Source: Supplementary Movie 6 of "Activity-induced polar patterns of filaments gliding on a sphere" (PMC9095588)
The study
The authors enclose short actin filaments (typical length about 0.6 µm) with biotinylated heavy meromyosin motors in giant lipid vesicles. There are no cells; the proteins are purified, with actin and myosin from rabbit muscle. The motors are bound through streptavidin to biotinylated lipids on the inner leaflet and, fuelled by ATP, propel the filaments along it. A polymer (PEG) keeps filaments close to the membrane. The study asks how a closed, curved surface affects their collective organisation.

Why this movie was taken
It follows one vesicle at 300 nM actin, a middle concentration in the series of 100 to 600 nM. Only actin is labelled (Alexa Fluor 488 phalloidin), shown in false colour from dark purple (low signal) to yellow (high). Motors and membrane are not labelled. Single panel, apparently a z-projection of confocal stacks, so depth is flattened. 99 frames; the printed clock, read as h:min:s, runs from 00:00:00 to 01:17:35, about 48 s per frame if evenly spaced. Scale bar 10 µm.

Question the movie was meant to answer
How do the arrangement and motion of the filaments on the vesicle's inner surface change over time at this concentration?

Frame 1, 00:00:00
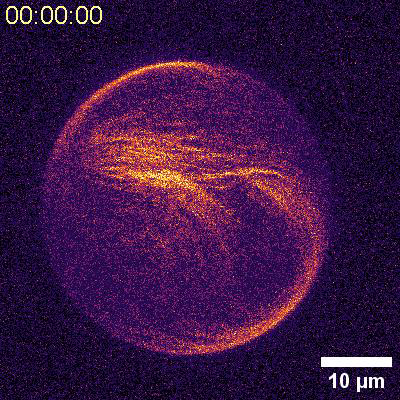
This is a minimal active system: actin filaments about 0.6 µm long confined to the inside of a closed lipid vesicle roughly 40 µm across. Heavy meromyosin is anchored to the inner leaflet through streptavidin and biotin. Its heads hydrolyse ATP and step toward each filament's barbed end, so in gliding assays the filament slides with its pointed end leading. PEG crowds filaments against the membrane and, in related flat assays, favours alignment when gliding filaments collide. A sphere adds a constraint, because an aligned layer covering it cannot avoid defects and streams have no edge at which to leave. The experiment asks what collective pattern results at 300 nM actin, and whether it lasts.

The filaments are already collectively organised at clock zero. Actin is concentrated in a broad, finely streaked band across the vesicle, which splits into branches, including a thin curved strand, and appears to continue into a dense arc along one side. These streams are tens of filament lengths long, so each must contain many aligned filaments. Elsewhere the membrane carries only sparse actin. Edge-on viewing brightens the whole rim, but its unevenness points to real density differences. Dense streams therefore probably coexist with a dilute population; one frame cannot show their direction, polarity or front-to-back membrane position.

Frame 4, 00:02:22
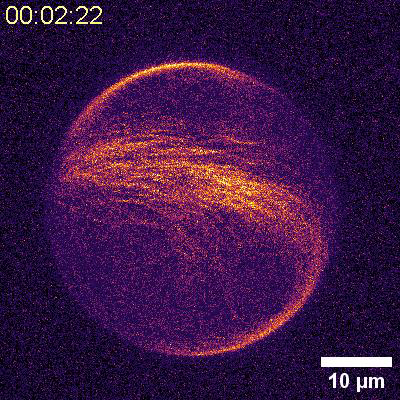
The filaments are merging separate streams into one continuous belt, while the dense/dilute coexistence persists. A second stream, fed from the dense arc along one side, pushes its tip across the membrane behind the first. The thin curved strand ahead of it is already less distinct by 00:00:47, the gap closes by about 00:01:35, and the branch that turned away from the main band fades. The belt now runs almost from one edge of the vesicle to the opposite side, where it bends smoothly into the arc, supporting the continuity suggested earlier.

Streams meeting at shallow angles probably align through repeated collisions under PEG crowding. The first stream's dense patch spreads toward the margin opposite the arc and dims. The arriving stream then holds the densest stretch, which moves about 3 µm away from the arc between 00:01:35 and 00:02:22, while the arc itself loses roughly a sixth of its signal. Net flow therefore probably runs out of the arc and along the belt. In the authors' companion movie at 100 nM actin a stream travels at 40-50 nm/s, about 2 µm per frame here, so gliding could produce this shift. The fine streaks rearrange within the longer-lived belt, as expected if filaments keep flowing through it.

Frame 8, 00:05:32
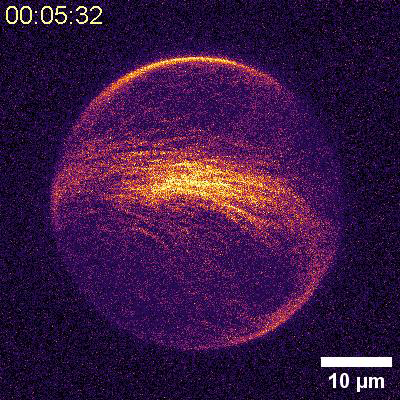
The filaments are flowing out of the dense arc and along the belt toward the opposite margin. The belt's densest stretch travels about 10 µm in that direction between 00:01:35 and 00:04:45, roughly 50 nm/s. Over this interval the arc behind it loses about a fifth of its signal, and the margin ahead brightens more than twofold. The companion stream moves at 40-50 nm/s, so the dense stretch probably travels with its gliding filaments. This strengthens the directional flow suggested earlier. Vesicle rotation alone is unlikely, because the bright upper rim moves much less.

From 00:04:45 the dense stretch stays near mid-belt and remains brighter than before, probably as actin from the arc gathers into it. Phalloidin-stabilised actin in a closed vesicle is unlikely to grow much, so redistribution is the simplest explanation, although overlap of front and back membrane in the projection could add signal.

Thin curved strands fan out from the belt's lower flank around 00:04:45, and fewer remain by 00:05:32, so filaments probably still leave and rejoin. The belt's leading end now curves along the vesicle margin, hinting that it continues around the sphere, but a closed ring is not shown.

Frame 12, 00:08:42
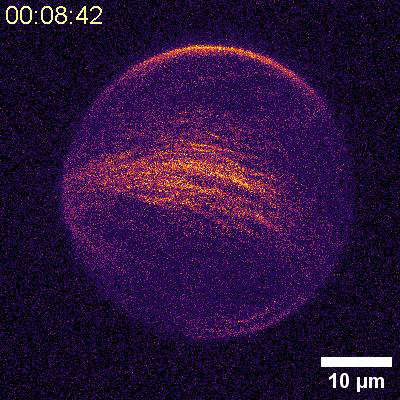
The filaments keep streaming away from the side arc along the same belt, which now looks like a broad set of parallel lanes and less like one compact dense patch. By 00:06:20 the dense stretch has lengthened toward the margin ahead of it, and it stays extended through 00:07:55 while the fine strands within it and along its lower flank keep changing. The arc behind it has been draining steadily and the margin ahead keeps brightening, so this elongation is probably the stream spreading along its own path. Gliding and PEG-assisted alignment probably maintain that path while strands turn over.

At 00:08:42 actin signal drops everywhere within a single step, including the rim and the surroundings. Stabilised filaments could hardly vanish that fast, so a change in imaging is more likely than disassembly. The belt's pattern did change: darker lanes separate its bundles, and the drained side arc is now barely visible. A faint band also curves along the opposite margin, where the stream leaves the visible face. Filaments may be turning along that margin, or a different depth range may be sampled; later frames should tell.

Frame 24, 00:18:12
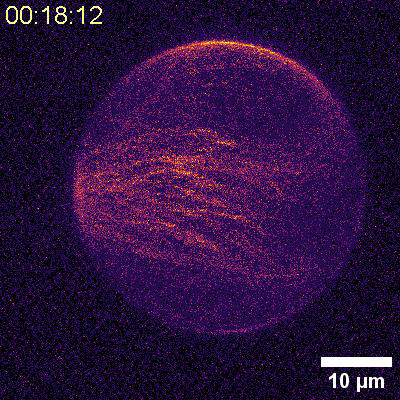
The filaments are spreading from one compact belt into a wider family of loosely separated streams, and the belt's dense part keeps moving toward the margin it leaves by. Until about 00:13:27 the belt stays fairly dense and mainly flattens its arch, although its side near the vanished arc empties. From 00:15:02 gaps open between its strands, and the lower ones diverge away from the bright margin ahead. By 00:18:12 the belt is up to about 20 µm wide, against roughly 10-13 µm before, and its strands are thin and faint. The upper rim stays bright, so bleaching alone is unlikely to explain the fading. Filaments have probably spread over more membrane and travelled on to the unseen side.

Alignment still holds within each strand, but cohesion between strands has weakened. Small deviations in gliding direction, amplified by collisions, could splay a stream this way. Strand patterns keep changing, arguing against a frozen network, though slow turning of the vesicle could contribute. The faint band along that margin is absorbed as the lower strands spread into it. Part of the dimming seen at 00:08:42 reverses in one step at 00:10:17, again in rim and surroundings together, which supports an imaging change.

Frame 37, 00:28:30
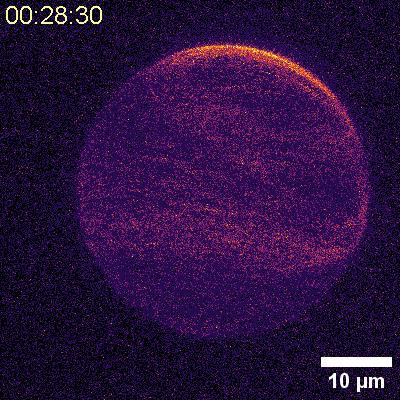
The filaments are redistributing around the sphere, and the loose belt is giving way to a broader, more diffuse circulation. The belt parts along its middle: by 00:23:45 one arched strand separates above a lower band, and the upper streams then become fainter and more scattered. The lower band instead lengthens, reaching the opposite margin and bending upward there by about 00:26:55. Its densest part also moves toward that margin by roughly 8 µm in the last five minutes, at about 30 nm/s, against the direction in which the first belt flowed. Actin declines at the margin where that belt left the visible face, while it rises along the opposite side and the upper rim thickens. These opposing changes argue against bleaching or a uniform focus loss as the whole explanation.

The filaments are probably still gliding in aligned lanes, but these now diverge and carry actin over more of the membrane. The shift within the lower band could be a stream travelling that way, or one stream draining as another arrives at the far margin. Slow rotation of the vesicle could contribute, though rigid rotation would not easily explain the splitting. The lower band and bright upper arc may belong to one curved path, but their connection is not resolved.

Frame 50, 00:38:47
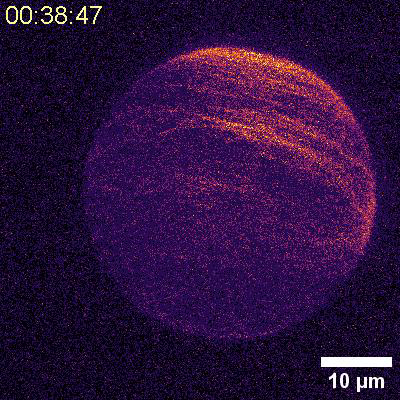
The filaments are again concentrated in a dense, multi-lane belt, now arching across the upper part of the vesicle, while the lower band thins out. The lower band's density first gathers at the side margin by 00:33:15, where actin curves upward along the edge. At the same time faint arched strands appear below the bright upper rim. By 00:35:37 one has become a dense stream with a sharp lower edge and a pointed end. That end advances away from the side margin by about 6 µm from 00:34:50 to 00:38:47, roughly 1.6 µm/min or 27 nm/s. By then several near-parallel lanes fill the space between the stream and the rim, bending together toward the side margin.

An advancing end is what a polar stream gliding out from that margin would show, so part of this belt is probably arriving by motor-driven flow, perhaps fed by the lower band turning along the edge. A dense belt previously seen edge-on at the upper rim has probably also moved into view; the rim's broadening inward fits this. Either way, my reading of a lasting shift to diffuse circulation was premature.

Recovered brightness argues against bleaching as the main cause of the earlier fading. Strands keep rearranging after 38 minutes, suggesting that motors still have usable ATP.

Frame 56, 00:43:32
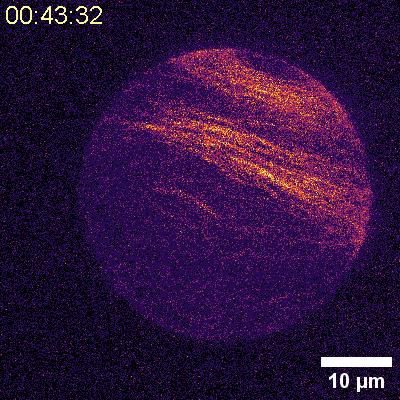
The filaments extend the lower stream across the vesicle as its pointed end keeps advancing from the side margin, and the actin resolves into two dense, roughly parallel bands. The end moves about 10 µm along the membrane between 00:38:47 and 00:43:32, roughly 2 µm/min or 35 nm/s, close to the 40-50 nm/s of the companion stream. Gliding therefore probably drives it, with the filaments in this lower stream moving mostly away from that margin. The band also brightens and tilts more steeply.

The upper band moves off the rim gradually, until by 00:43:32 an actin-poor patch of membrane lies beyond its outer edge. Both bands shift sideways by about 4-5 µm in under five minutes, roughly 1 µm/min. This shared displacement favours a dense belt coming into view from the rim, by reorientation or slow turning of the vesicle, but sideways drift cannot explain the stream growing lengthwise. Lanes also continue to split and merge, and a thin strand lies below the lower band, so filaments probably still glide and realign. The bands could be opposite sides of one ring or two separate streams; the upper band shows no clear direction yet.

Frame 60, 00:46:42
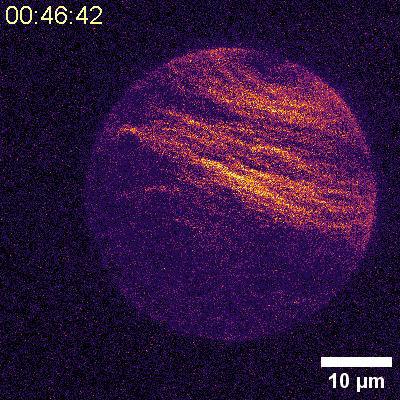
The filaments keep the lower stream advancing, and its pointed end is now near the opposite margin, having moved another 5 µm or so since 00:43:32. At about 1.5 µm/min this is somewhat slower than before. By 00:46:42 the end bends into a small hook, as if its leading filaments turn aside from the course of the stream. Lanes multiply within the lower band and spread toward the side margin, where the two bands come closest. An oblique actin-poor gap still separates the bands across most of the vesicle, so they touch without fusing.

Bundles inside the bands split and rejoin from step to step, and the lower edge stays dense and sharp. The thin strand below fades within about 90 s and a fainter one appears nearby by 00:46:42, so filaments probably still peel off along the boundary. The upper band keeps drifting away from the rim by roughly 3 µm in three minutes, and the lower edge moves the same way, so slow reorientation or vesicle rotation continues.

Actin curves partly around the actin-poor patch near the rim. That patch may be the centre of a circulating upper band, where alignment must break down on a sphere, but closed flow is not resolved. Bands that remain apart despite shallow contact might be moving in opposite directions, which is a guess at this stage.

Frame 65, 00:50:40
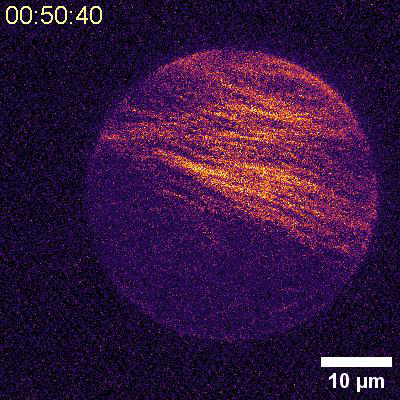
The filaments are spreading into a nearly continuous, multi-lane sheet over the upper half of the vesicle, while the lower half stays actin-poor. An oblique gap still separates the upper and lower bands at 00:48:17, but strands progressively bridge it, leaving only narrow, shifting lanes by 00:50:40. Gliding filaments probably cross between lanes and realign at shallow angles. The lower stream's end loses its hook and now reaches the opposite margin, and thin strands still come and go below its lower edge.

Actin also invades the patch near the upper rim. The adjacent rim brightens from about 00:49:05, and between 00:47:30 and 00:50:40 the dark stretch of rim shortens from one side only. Its boundary there advances roughly 9 µm, near 50 nm/s, starting from the side where the upper band meets the rim, while the other boundary moves much less. A stream of filaments gliding in along the rim fits this better than rotation, which should have moved both boundaries together. If these filaments come from the upper band turning around the patch, that band would run opposite to the advancing lower stream; a separate stream from the hidden membrane is equally possible.

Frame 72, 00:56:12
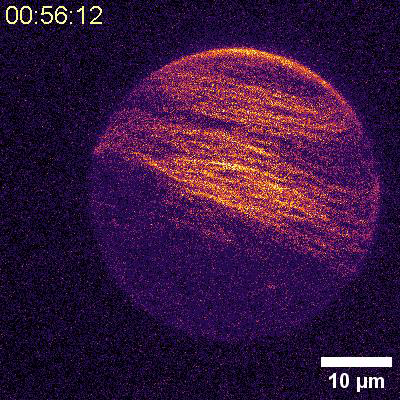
The filaments keep circulating in the same broad, multi-lane belt, while actin builds up along the upper rim. The rim brightens gradually from about 00:52:15 and is a sharp, dense arc by 00:56:12, with an actin-poor zone beneath it that is recognisable by 00:53:50 and persists. The filling I described at 00:50:40 was therefore temporary, and a recurring void could lie near a pole or defect that streams bend around. The dense arc may be its far side seen edge-on, continuing the stream that advanced along the rim, or another stream approaching from the hidden membrane.

Within the lower band, strand texture still shifts on average in the direction its end advanced earlier, by about 1-1.5 µm per frame, consistent with continued gliding. The upper band gives no reliable direction. The belt's lower edge moves about 2 µm farther from the rim on the side the stream end reached, but hardly on the other, so the belt is pivoting more than shifting. Narrow gaps open and close between lanes, and faint strands recur below the edge. Filaments thus probably still exchange between lanes while alignment preserves the belt.

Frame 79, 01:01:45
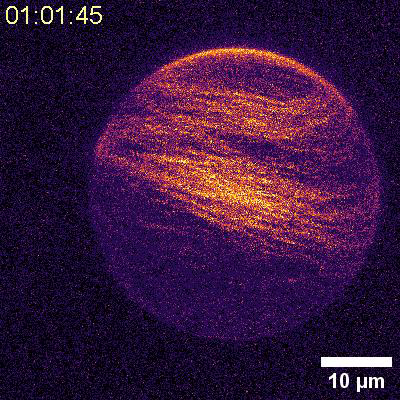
The filaments are now organised around a growing actin-poor hole beneath the upper rim. It widens gradually from about 00:58:35, and by 01:01:45 it is a lens roughly 18 µm long and 4 µm across. At one end the upper band turns up toward the dense rim arc, so the actin nearly encircles the hole. This supports the pole idea: aligned streams circling a sphere must leave a point where alignment fails, and here it would be seen obliquely, with the rim arc as the far side of the loop. The hole has lasted about eight minutes, far longer than individual lanes. A closed circulation remains unproven, because the direction of travel around the hole is unresolved.

Between the two bands, the gap is clearest toward one side margin at first, then farther along the belt toward the other from about 01:00:10, while the lower band stays densest near its middle. Its lower edge becomes less sharp, with faint strands outside it. That edge moves only about 2 µm near the margin where the bands converge and little elsewhere, so slow turning alone is unlikely to explain these changes; filaments are probably still gliding and exchanging between lanes.

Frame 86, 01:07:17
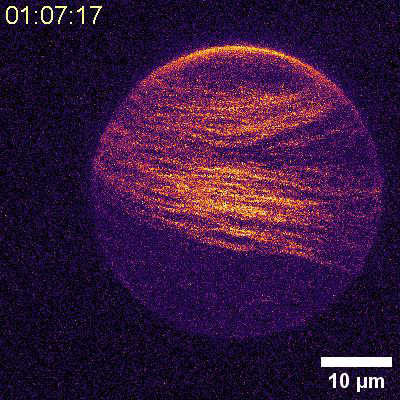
The filaments run in two branches that converge near one side margin: an upper branch bends around the hole, while a lower branch continues across the vesicle. Strands bridge the gap between them for the first few minutes. From about 01:04:55 an actin-poor wedge opens toward the far margin, and by 01:07:17 the upper lanes curve together up to the rim arc. This strengthens the loop-around-a-pole idea, since the hole persists and its neighbouring lanes follow its contour. The wedge could be where one stream splays into two paths, or where two streams travelling in opposite directions lie side by side without merging; the flow here is not resolved, and the front and back membrane cannot be separated.

The branches also turn by different amounts: upper lanes swing by roughly 15° and lower lanes by about 5°. The lower edge moves about 4 µm farther from the upper rim on the converging side, but not at the far end, and becomes sharp again as the outlying strands fade. Such uneven turning favours filaments changing course over simple vesicle rotation, although rotation may contribute. Continued lane turnover after 67 minutes suggests the motors remain active.

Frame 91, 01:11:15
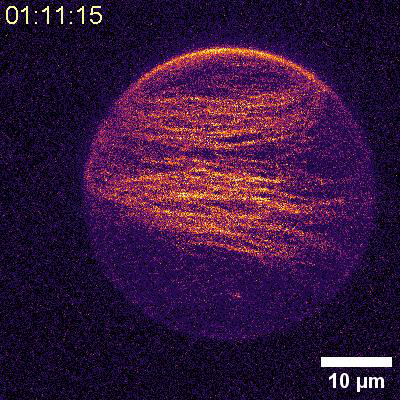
The filaments hold the same two-branch pattern, and the hole beneath the rim is now nearly 18 minutes old and no longer growing much, while the lanes around it rearrange at every step. From 01:08:05 the upper lanes curve together up to the rim at the far side, still following the hole's edge. Faint strands cross the hole from about 01:08:52 without filling it, so a few filaments probably stray in while most keep bending around it. That fits a long-lived pole-like defect, though the loop is still not shown to close.

The gap between branches reaches toward the margin where they converge, but strands repeatedly bridge it, suggesting limited exchange. The lower branch also fades and frays before the far margin, perhaps as its filaments splay or pass out of the sampled depth. A small actin spot in the dilute half travels about 4 µm between 01:08:05 and 01:09:40, then stays within about 1 µm until 01:11:15. Its earlier movement is about as fast as a stream, so it may be a small gliding cluster, and its pause says little about vesicle rotation.

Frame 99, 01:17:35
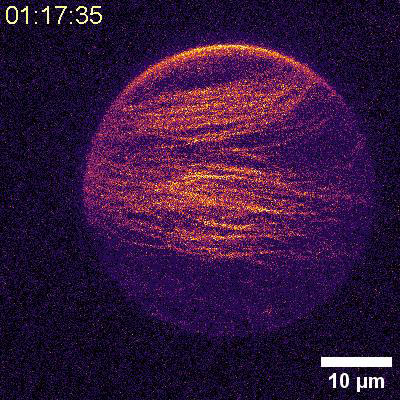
The filaments keep both branches to the end of the recording, with the upper lanes gathering into a tighter curved stream. Strands partly bridge the gap between branches at 01:14:25. From 01:15:12 the wedge is clearer again toward the far margin, and the upper lanes bend together up to the rim. The hole persists at about 24 minutes, consistent with a long-lived pole-like defect, though its loop is not shown to close. The branches therefore touch and exchange strands but do not fuse. Opposite directions of travel would explain this, but the movie does not resolve flow here.

The lower branch flattens further: its edge shifts about 2 µm away from the upper rim near the margin where the branches converge but little at the far end, and actin there spreads along more of the margin. Upper lanes tilt by about 10° more and lower lanes by about 5°, so they do not turn as one rigid body. The small actin spot drifts roughly 5 µm, reversing its earlier course and moving toward the vesicle's edge. It is therefore a poor marker of rotation and may be a gliding cluster, although slow rotation may still contribute. Over 77 minutes, dense streams persist while their lanes and course keep changing.

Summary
Membrane-anchored heavy meromyosin uses ATP to propel short actin filaments along the vesicle's inner leaflet. PEG keeps them at the membrane, and collisions probably align them into streams. Streams already exist at clock zero. A second one flows in from a dense side arc and merges with the first into one belt by 00:02:22. Its dense stretch travels about 10 µm in three minutes (roughly 50 nm/s) as the arc drains. The belt splays to about 20 µm wide by 00:18:12 and becomes more diffuse by 00:28:30. From about 00:35 a new stream advances end-first from one side margin at roughly 25-35 nm/s, below an upper band that comes into view from the rim. The two bands stay separated by a gap at 00:46:42 and are bridged into a nearly continuous sheet only around 00:50:40. An actin-poor hole is recognisable beneath the upper rim from about 00:53:50, widens by 01:01:45 and persists to 01:17:35, with lanes bending around it. From 01:04:55 a wedge separates upper and lower branches; strands bridge it repeatedly but the branches do not fuse.

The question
The movie answers this largely for arrangement and partly for motion. At 300 nM, filaments form dense, aligned, multi-lane streams beside actin-poor membrane (00:00:00, 00:43:32). These splay (00:18:12), reconcentrate and end as two adjacent branches, one bent around a persistent hole (01:01:45, 01:17:35), with no static pattern reached in 77 minutes. Stream direction and speed can be read early (00:01:35-00:04:45) and from the advancing lower stream (about 00:35-00:50). Both are near the 40-50 nm/s of the authors' companion movie at 100 nM. Sideways drift, up to about 1 µm/min, is slower and may include vesicle rotation. The authors' caption describes two long streams travelling in opposite directions, which do not merge and build two concentric vortices of opposite handedness. The two unfused branches and the loop around the hole fit this, but the upper band's direction and the late flow could not be measured here, and neither loop is shown to close. Single filaments are not followed. One vesicle cannot establish concentration dependence.

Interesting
First, two dense bands lie side by side for over half an hour, bridged repeatedly without fusing, whereas the early streams merged within two minutes. Opposite travel could explain this, because filaments meeting head-on are recruited less readily than those meeting at acute angles in flat assays (PMC5489493). Around 00:49 actin also advanced along the far rim of the patch in the sense expected if the upper band counter-circulates. Confidence is moderate. Sparse differently labelled filaments, imaged every few seconds, would give direction in each band and map the winding around the hole.

Second, streams have a sharp edge against a nearly empty half of the vesicle from about 00:43 onward. This could be coexistence of dense and dilute filaments, as in flat assays (PMC5489493), or an uneven motor distribution. Confidence is moderate for coexistence, low for its cause. Labelled motors and sparse labelled filaments would separate these and measure exchange across the edge.

Third, the first belt leaves across one margin in the first minutes and actin builds at the opposite margin about 20 minutes later. Half the circumference, about 65 µm, would take about 24 minutes at 45 nm/s, so the same stream may have gone round the unseen side. Confidence is low, since rotation or a different stream would look similar. Fast full-volume imaging with membrane-bound beads would test it.

